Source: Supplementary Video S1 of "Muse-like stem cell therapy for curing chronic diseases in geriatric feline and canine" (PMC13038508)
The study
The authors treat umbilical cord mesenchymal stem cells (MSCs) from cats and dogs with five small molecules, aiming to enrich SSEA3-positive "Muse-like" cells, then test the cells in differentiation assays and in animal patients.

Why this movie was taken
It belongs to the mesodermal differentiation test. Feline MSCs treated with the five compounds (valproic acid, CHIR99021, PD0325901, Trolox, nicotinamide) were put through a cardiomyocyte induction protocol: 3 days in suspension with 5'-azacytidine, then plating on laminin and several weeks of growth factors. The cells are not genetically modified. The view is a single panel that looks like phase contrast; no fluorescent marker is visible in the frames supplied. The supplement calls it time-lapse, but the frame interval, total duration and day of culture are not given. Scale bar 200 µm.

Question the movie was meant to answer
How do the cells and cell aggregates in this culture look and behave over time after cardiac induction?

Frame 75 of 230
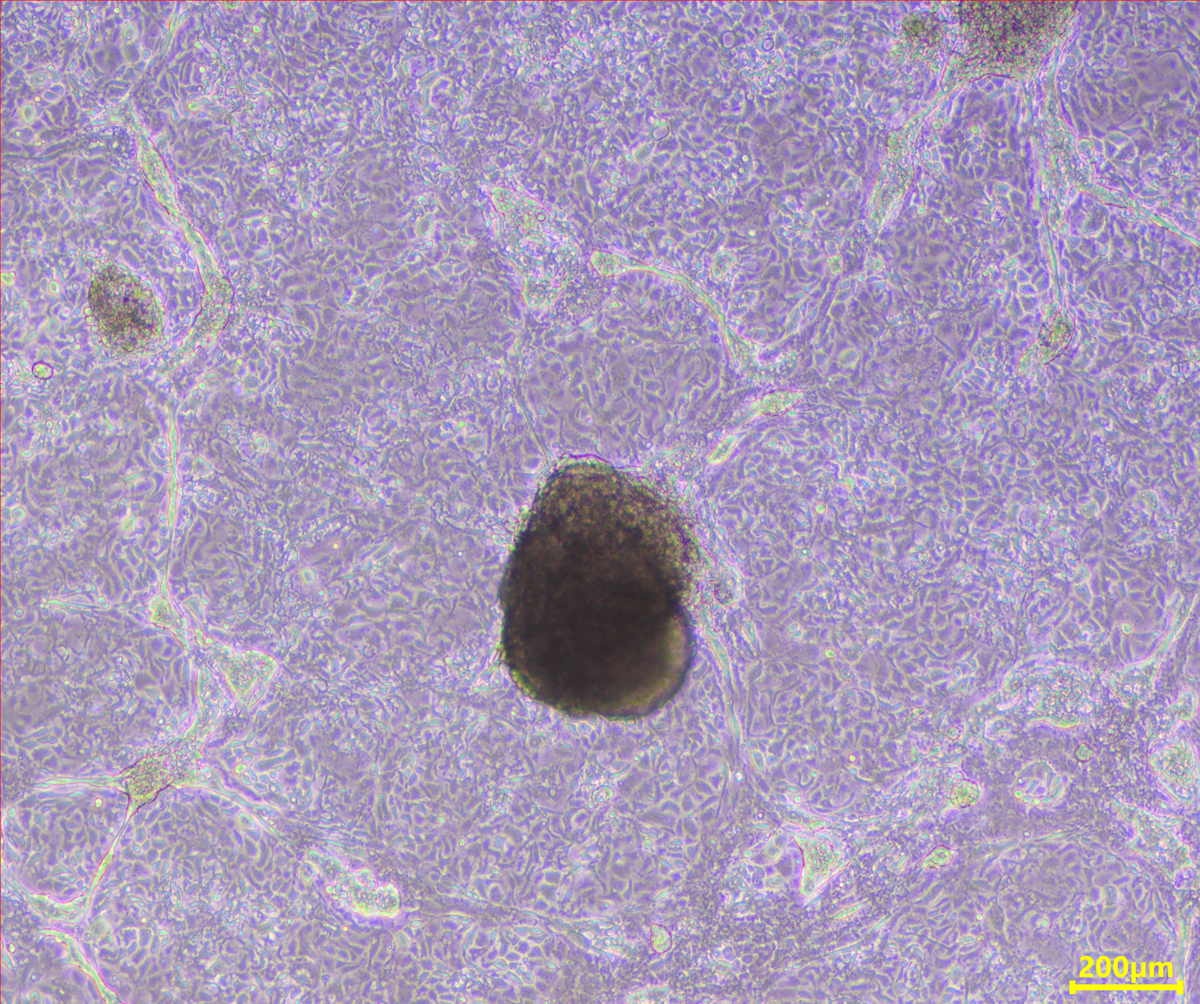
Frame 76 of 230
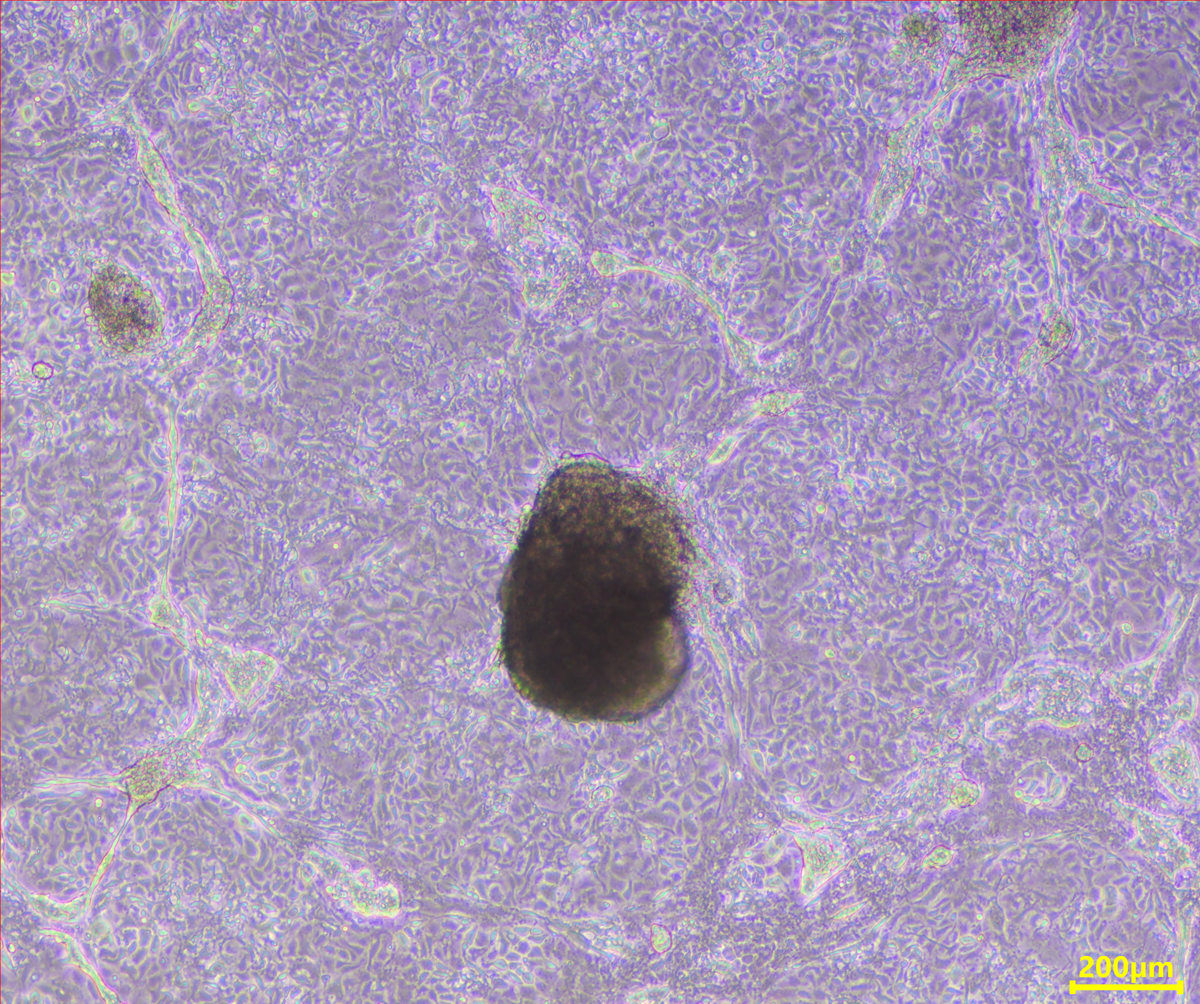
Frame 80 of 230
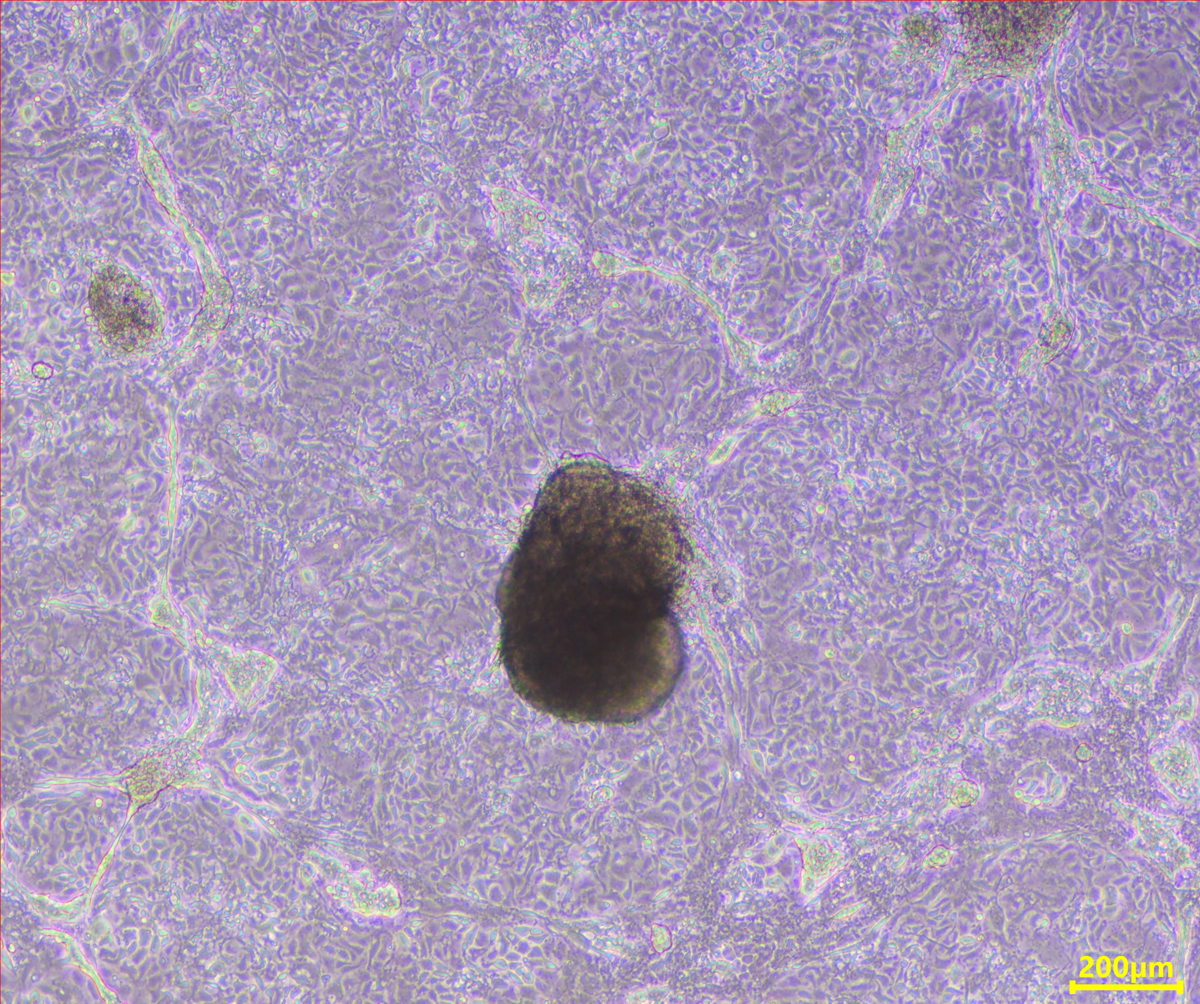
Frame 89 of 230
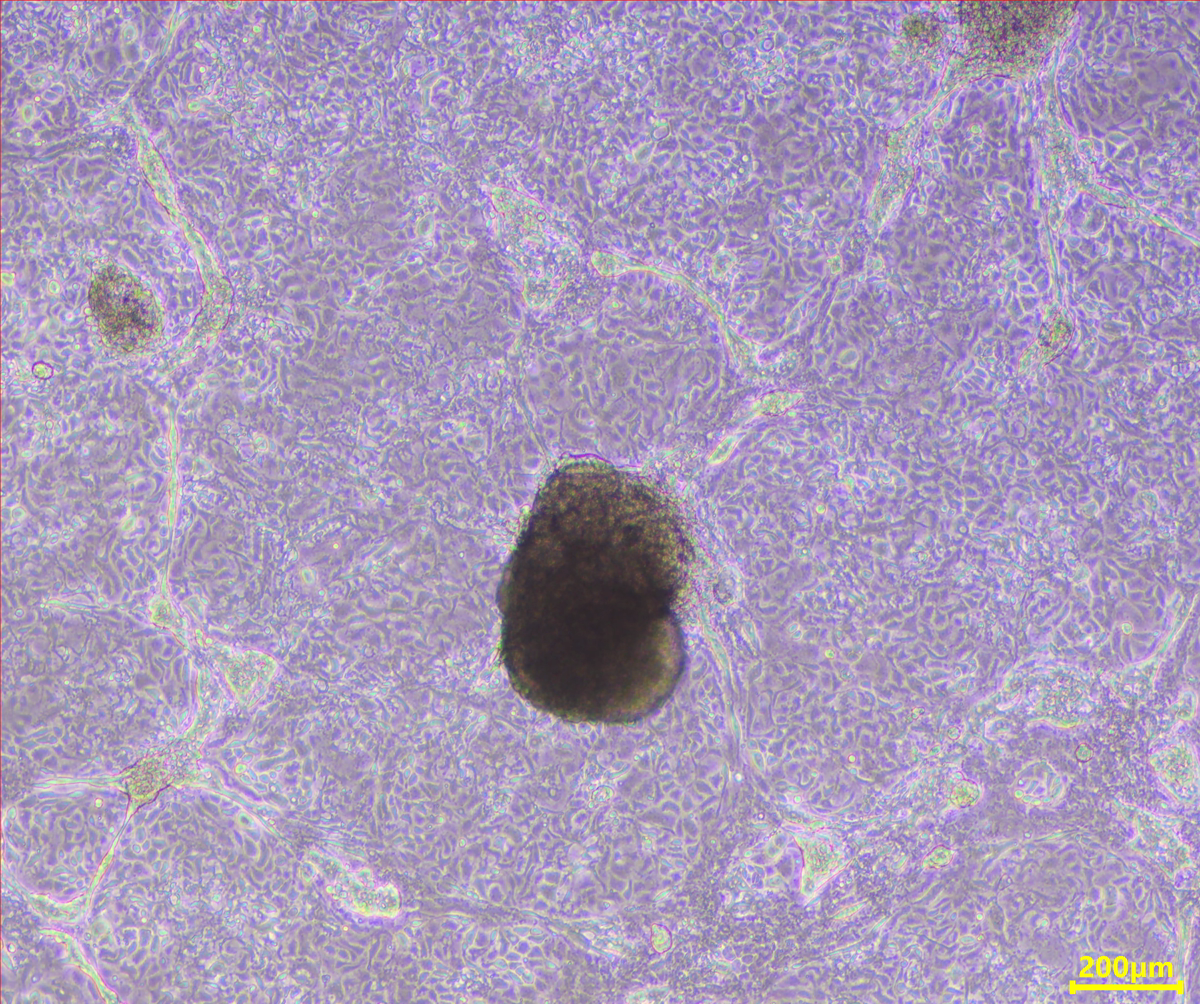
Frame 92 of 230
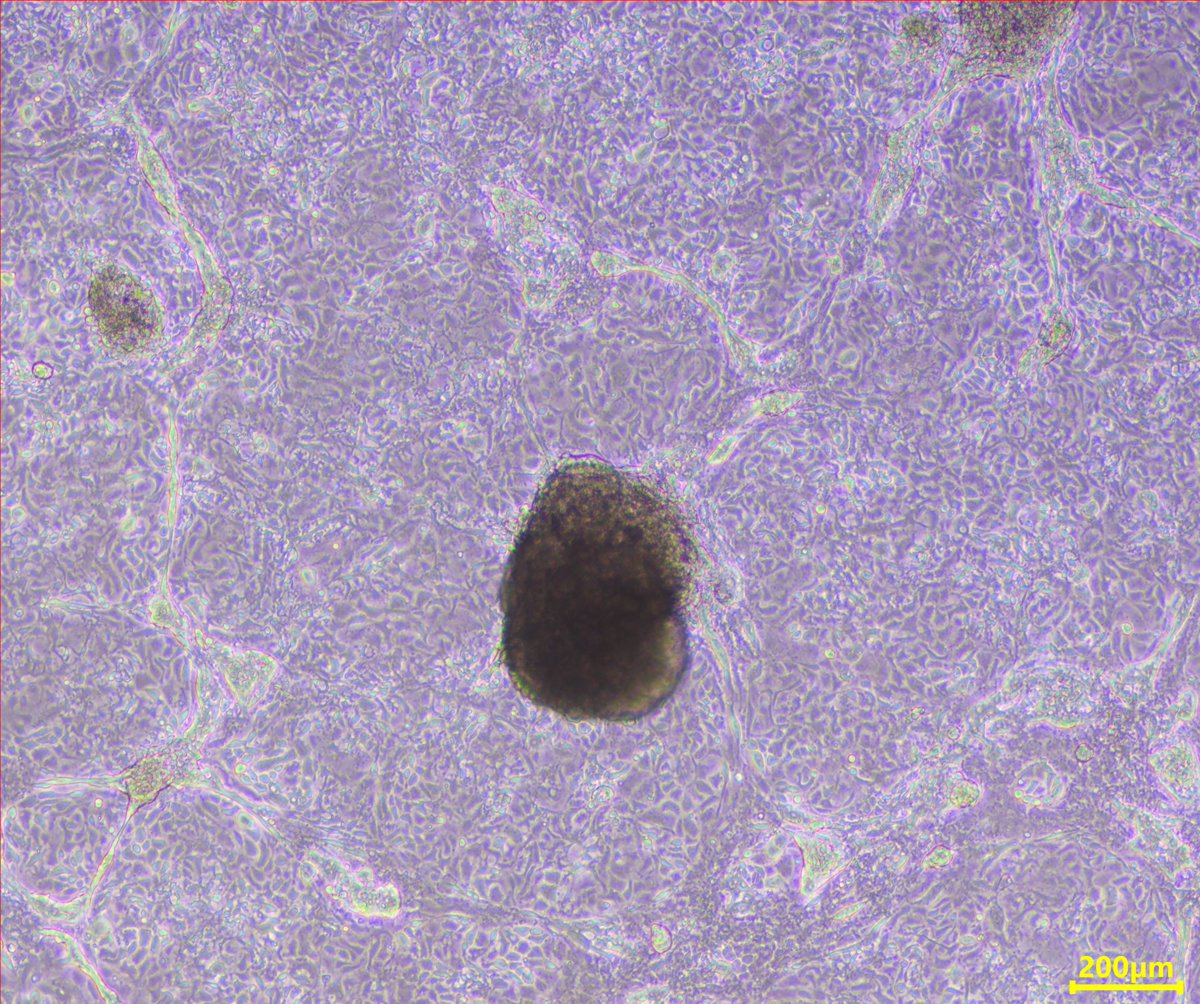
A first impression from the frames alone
Under one apparent trigger, the main aggregate stays contracted more than twice as long as the second aggregate. Seen: the main aggregate spends about 16 frames beyond half-shortening in both beats, the second aggregate only about 6, and most cords also twitch briefly. Each value repeats, so it belongs to the site and not to chance. Inference: the sites may contain different contractile cell types or maturation states (for example long-plateau and short-twitch cells), or the bulk and load of the main aggregate may slow its release. The hold followed by a fast release is less like pure viscous drag, which would give a gradual release from the start.

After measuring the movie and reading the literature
One heart-like clump holds its squeeze longer
In one culture said to come from cat umbilical-cord stem cells, a large dark clump and a neighbouring clump beat one after the other at the same rate, and in both recorded beats the large one stayed squeezed two to three times as long.

The cause cannot be tested here: there is no voltage, calcium, drug or stain at either site. What can be tested is the motion, and it supports the first reader's observation in two of two beats, for one pair of aggregates in one field.

The large dark aggregate pulls in at frames 75-76 and again at 177-179. A second aggregate, cut by the top edge, follows about 2.7-2.9 frames later at half-rise. Both keep an interval of 102-104 frames, consistent with one rhythm, though two beats cannot prove coupling. The main aggregate spends 14-16 frames beyond half-shortening and the second 5-6. By tile, 38 of 42 on the main aggregate last at least 10 frames and 12 of 12 on the second last under 7. Elsewhere 22 of 25 repeatable tiles last under 7, and 11 more were too weak to repeat. Four main tiles are short in both beats, unexplained.

The shape is informative. Rise and fall take similar times at the two sites; the time near full shortening is about 11-13 frames against about 3. Drag alone would slow the release, and low-pass filtering the short twitch fits poorly, R2 0.85.

A mechanical stop remains a serious rival. A saturating transform of the second's twitch reaches R2 0.96 and 0.87 if its lag is free, and 0.97 and 0.93 with filtering. At lags near those measured at half-rise it falls to about 0.8, and the two traces form a wide loop. But the low-level lag in beat one was only 1.5 frames, and within the main aggregate duration rises weakly with amplitude. I put longer activation at 55% and a mechanical limit at 30%. No cell type can be named.

In the companion movie, described as canine, 0 of 45 repeatable tiles on the large aggregate hold for 10 frames; it lasts about 6, and an edge aggregate 4-5. A large aggregate therefore need not hold long, but that one is flatter and frame rates are assumed equal.

The source paper shows the aggregate as a still with a separate cTnI stain and gives no contraction timing. Action potential duration is known to differ among and within stem-cell-derived cardiac clusters (PMC4700458). What is left as new is a small example seen as motion. Voltage and calcium at both sites, with partial contraction block, would decide the cause.

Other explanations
1) Mechanical limit, about 30%. The thick, loosely held aggregate is compacted to a stop and stays there until force falls below a threshold. For: amplitude about 10 times larger; saturation R2 0.96/0.87 at free lag; rho 0.32. Against: R2 drops to 0.82/0.85 at lag 2 and 0.78/0.79 at lag 2.5, near the half-rise lag of 2.7-2.9; the fit needs the second's 15-20% tail, which may itself be passive pull. A saturating main would cross half-rise early, so the observed lag does not fully exclude it.
2) Viscous or bulk-slowed release alone, about 5%. Against: fall is no slower than at the second site; low-pass fit poor.
3) Sequential firing within the main aggregate, about 7%. Against: median half-rise is 75.8 and 38 of 42 tiles are individually long. But tissue moves as a piece and deep layers are not visible, so it is not excluded.
4) Measurement artefact, about 3%. Against: several windows, both beats, steady background. Out-of-plane motion and the cropped second aggregate remain limits.
Size alone: Video_2 argues against it, but that aggregate is flatter and paler, reportedly another species, and equal frame rates are assumed.

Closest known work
Nearest: PMC4700458 (opened, passages). Voltage mapping of human ES-derived cardiac clusters: action potential duration varies among and within clusters, even at similar beat rates. Same: duration specific to site. Differs: voltage not motion, separate dissected clusters, human cells. Left as new: only an example seen as motion, in two aggregates of one sheet described as feline cord-derived.
PMC4829731 (opened, passages): cord perivascular cell aggregates contract in synchrony on a shared rat cardiomyocyte feeder layer; no durations in the passages read.
PMC10643565 (opened, passages): video contraction of cardiac clusters; apparent duration differs with depth, a warning for thick against thin sites.
PMC7290967 and PMC4922542: seen in search only, not opened.

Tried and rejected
- Dark-area thresholding: dips mid-beat as shading changes.
- Raw image difference: saturates.
- Small left aggregate: 0.05-0.07 px, SNR 3-6, too weak.
- Short main tiles and odd onsets (e.g. 582,502; 662,702): they repeat in both beats, so I no longer call them tracking jumps; direction change or edge effects are possible, untested.
- Right-edge long site: one tile passes, its neighbours do not repeat (1102,742; 1142,742; 1142,822), so I no longer use it as evidence against the mechanical rival.
- First Video_2 edge-aggregate measurement used wrong rest frames; redone.
- Import error; no metadata for frame rate.

